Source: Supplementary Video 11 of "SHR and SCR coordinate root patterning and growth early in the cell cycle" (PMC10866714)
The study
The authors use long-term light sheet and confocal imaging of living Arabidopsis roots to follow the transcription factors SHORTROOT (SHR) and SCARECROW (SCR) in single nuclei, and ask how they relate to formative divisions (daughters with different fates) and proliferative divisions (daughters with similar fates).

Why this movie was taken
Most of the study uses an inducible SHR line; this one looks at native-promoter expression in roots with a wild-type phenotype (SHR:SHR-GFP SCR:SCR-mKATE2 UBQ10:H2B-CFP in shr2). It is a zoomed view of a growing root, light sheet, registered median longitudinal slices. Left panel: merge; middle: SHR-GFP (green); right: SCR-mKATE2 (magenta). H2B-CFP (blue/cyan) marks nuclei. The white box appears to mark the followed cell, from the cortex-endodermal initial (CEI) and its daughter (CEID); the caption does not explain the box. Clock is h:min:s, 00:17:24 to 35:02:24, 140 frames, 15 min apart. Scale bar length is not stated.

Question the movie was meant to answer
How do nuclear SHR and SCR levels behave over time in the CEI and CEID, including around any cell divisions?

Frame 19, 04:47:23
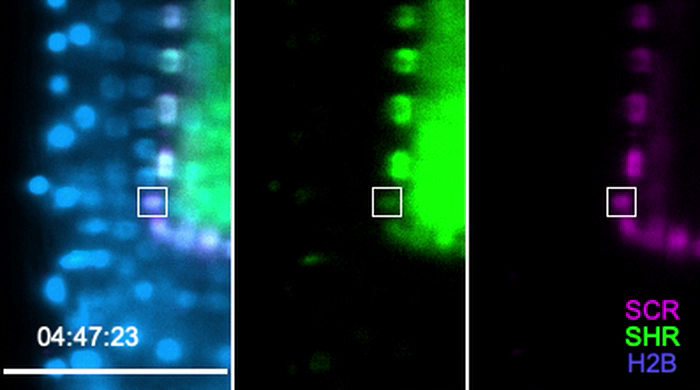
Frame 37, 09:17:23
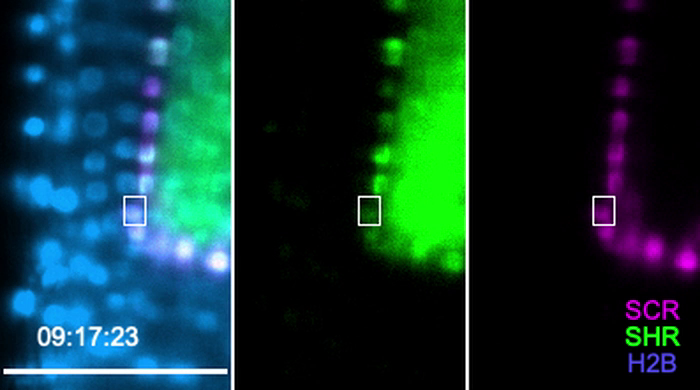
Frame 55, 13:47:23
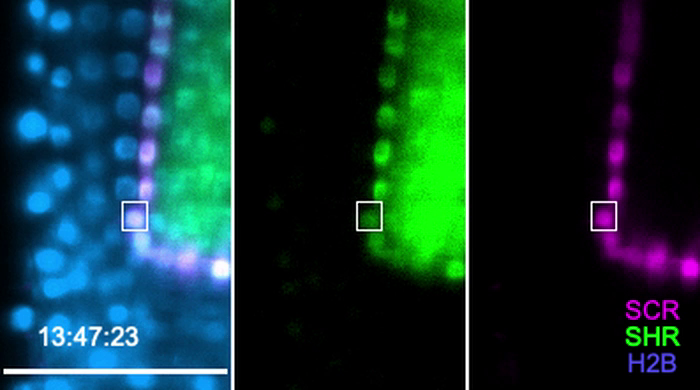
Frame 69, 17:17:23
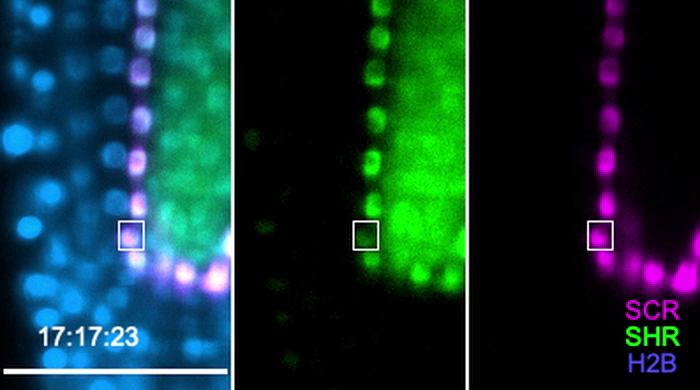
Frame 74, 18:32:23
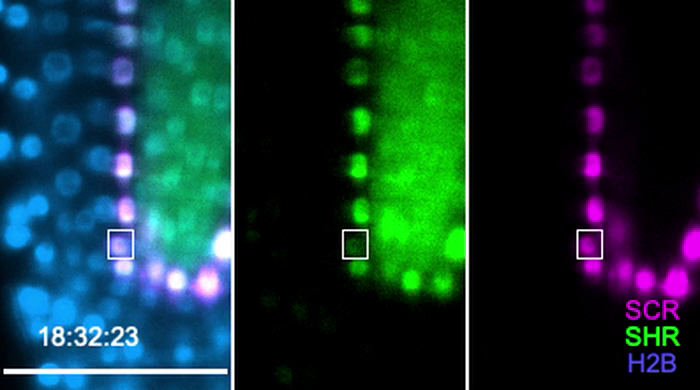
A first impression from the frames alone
The CEID divides lengthwise after about 31 hours of low nuclear SHR, while SHR-rich endodermal neighbours divide only transversely. Frames: the CEID is born near 04:02, keeps SHR well below its endodermal neighbours, shows no late peak, and has side-by-side H2B plates at 35:02. Endodermal cells with much more SHR form transverse plates near 08:47, 25:02, 29:32 and 30:47. Established: SHR with SCR promotes the formative division. Inference: a low level, perhaps read at one cell-cycle stage, is permissive, and something else (cell shape, position, competence, time since birth) sets plane orientation. A simple rule that more SHR means a lengthwise division fails in this root.

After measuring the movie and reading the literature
Dim-SHORTROOT stem cell daughter splits lengthwise; bright neighbours do not
In one living Arabidopsis root, one stem-cell daughter keeps a low, nearly flat amount of the regulator SHORTROOT for 31 hours and then splits lengthwise, while five measured neighbours with at least about twice as much split crosswise, which the source paper and earlier dose studies already account for.

What cannot be tested comes first. This movie has no SHR dose change, no cell-cycle marker and no membranes, so it cannot show what sets the division plane or when SHR is read.

What is seen is real. The cortex-endodermal initial divides at about 04:02. Its upper daughter, the CEID, lasts about 31 hours until two H2B bands lie side by side in the last frame, on a horizontal axis; the caption calls this formative. That is 1 of 1 CEID.

SHR in that nucleus falls from 201 display units in the initial to 85 after birth, rises a little to about 109 at 10-14 hours, and is 67-75 before division. There is no late peak. SCR rises over the same period. Five neighbours measured just before crosswise division, four above the CEID and one on the right flank, held 173 to beyond 255, 5 of 5 above the CEID. Two of these assignments correct my first report. Clipping and glare make the ratios approximate, not the order.

Some measurements go against a simple contrast. Newborn endodermal daughters briefly drop to CEID-like SHR (56-82 at frame 119) and then recover, and some cells higher in the file are no brighter than the CEID. In the authors' plots SHR rises again in 5 of 6 CEIDs; the flat trace is this one.

No other opened movie (0 of 3) shows a native-promoter CEID. The low-dexamethasone movie does show side-by-side plates in one cell after a weak SHR pulse, despite a caption saying proliferatively, perhaps a slip.

The finding is in the source paper. Extended Data Fig. 8d matches this cell in both division times and both curves. The text concludes that low SHR and SCR early in the cycle suffice, and that something else, perhaps SHR level or coregulators, must confine formative divisions to the CEID. In the review file the authors say CEI and CEID have less SHR than endodermis and cite evidence that high SHR inhibits formative division. A later review says high SHR suppresses, and intermediate SHR promotes, middle-cortex division. The original Koizumi papers could not be opened.

So the interpretation is partly supported: a rule across cell types that more SHR means a lengthwise wall fails in this root. A rule within CEIDs is untested, and the permissive, stage-specific reading rests on the paper's inducible line.

One small detail remains. The text says SHR returns quickly to pre-division levels, but this cell stays at about half its starting value and has the longest CEID phase of the six plotted. With one cell, that is a question for the raw data.

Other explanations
1. High SHR actively suppresses lengthwise division in endodermis (about 40% as a contributor, not exclusive of the best explanation). For: 5 of 5 measured crosswise dividers are SHR-rich; authors cite Koizumi 2012; a 2025 review says high SHR suppresses and intermediate SHR promotes middle-cortex division. Against: different cell types; no dose change; newborn endodermal daughters pass through CEID-like SHR.
2. Rising SCR, not SHR, sets timing or plane (about 15%). For: SCR rises before division in this cell. Against: neighbours are also SCR-rich; SCR has no common pattern in the other 5 of 6 plotted CEIDs.
3. A short SHR peak was missed (about 5%). Against: the authors' smoothed, background-corrected nuclear trace is flat; a one- or two-frame spike would be smoothed away.
4. Glare or bleed-through creates the CEID signal (about 7%). Against: nuclear outline visible at frames 24-60; bleed-through 0.017. For: outline is weak at frames 80-93.
5. Plane misread from one anaphase frame (about 3%). Against: caption says formative.

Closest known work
Nearest opened: PMC10866714 (source), same cell and same low-threshold conclusion. Left as new: only the side-by-side measurement of 1 CEID and 5 neighbours in one movie.
PMC12640907 (opened): review; high SHR suppresses and intermediate SHR promotes middle-cortex division. Same non-monotonic dose idea; endodermis, not CEID. Its reference list includes Koizumi 2012a, whose title says SCR inhibits periclinal ground-tissue divisions by keeping endodermal SHR high.
PMC3420204 and PMC3578895 (Koizumi 2012b, 2012a): tried, not in the open collection; known only through titles, the review and the authors' replies.
PMC8514818 (opened): older bistable view in which high SHR influx flips the CEI; opposite expectation.
PMC4946880 (opened): SHR mobility and SHR-SCR stoichiometry; passages read do not compare division planes.
PMC10095808 (opened): hybrid model of CEI division; passages read do not follow native SHR in one cell to division.

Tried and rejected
H2B normalisation from the merge (blue near-clipped). Automatic neighbour tracking: mixes cells at divisions; specific frames used instead, and two cell assignments from my first report were corrected on re-reading checks. A missed late peak was looked for and not found. Axis at frame 139 uninformative (63.7 degrees, nearly round). Ratios to clipped neighbours not given as exact. Videos 3 and 8 not quantified.

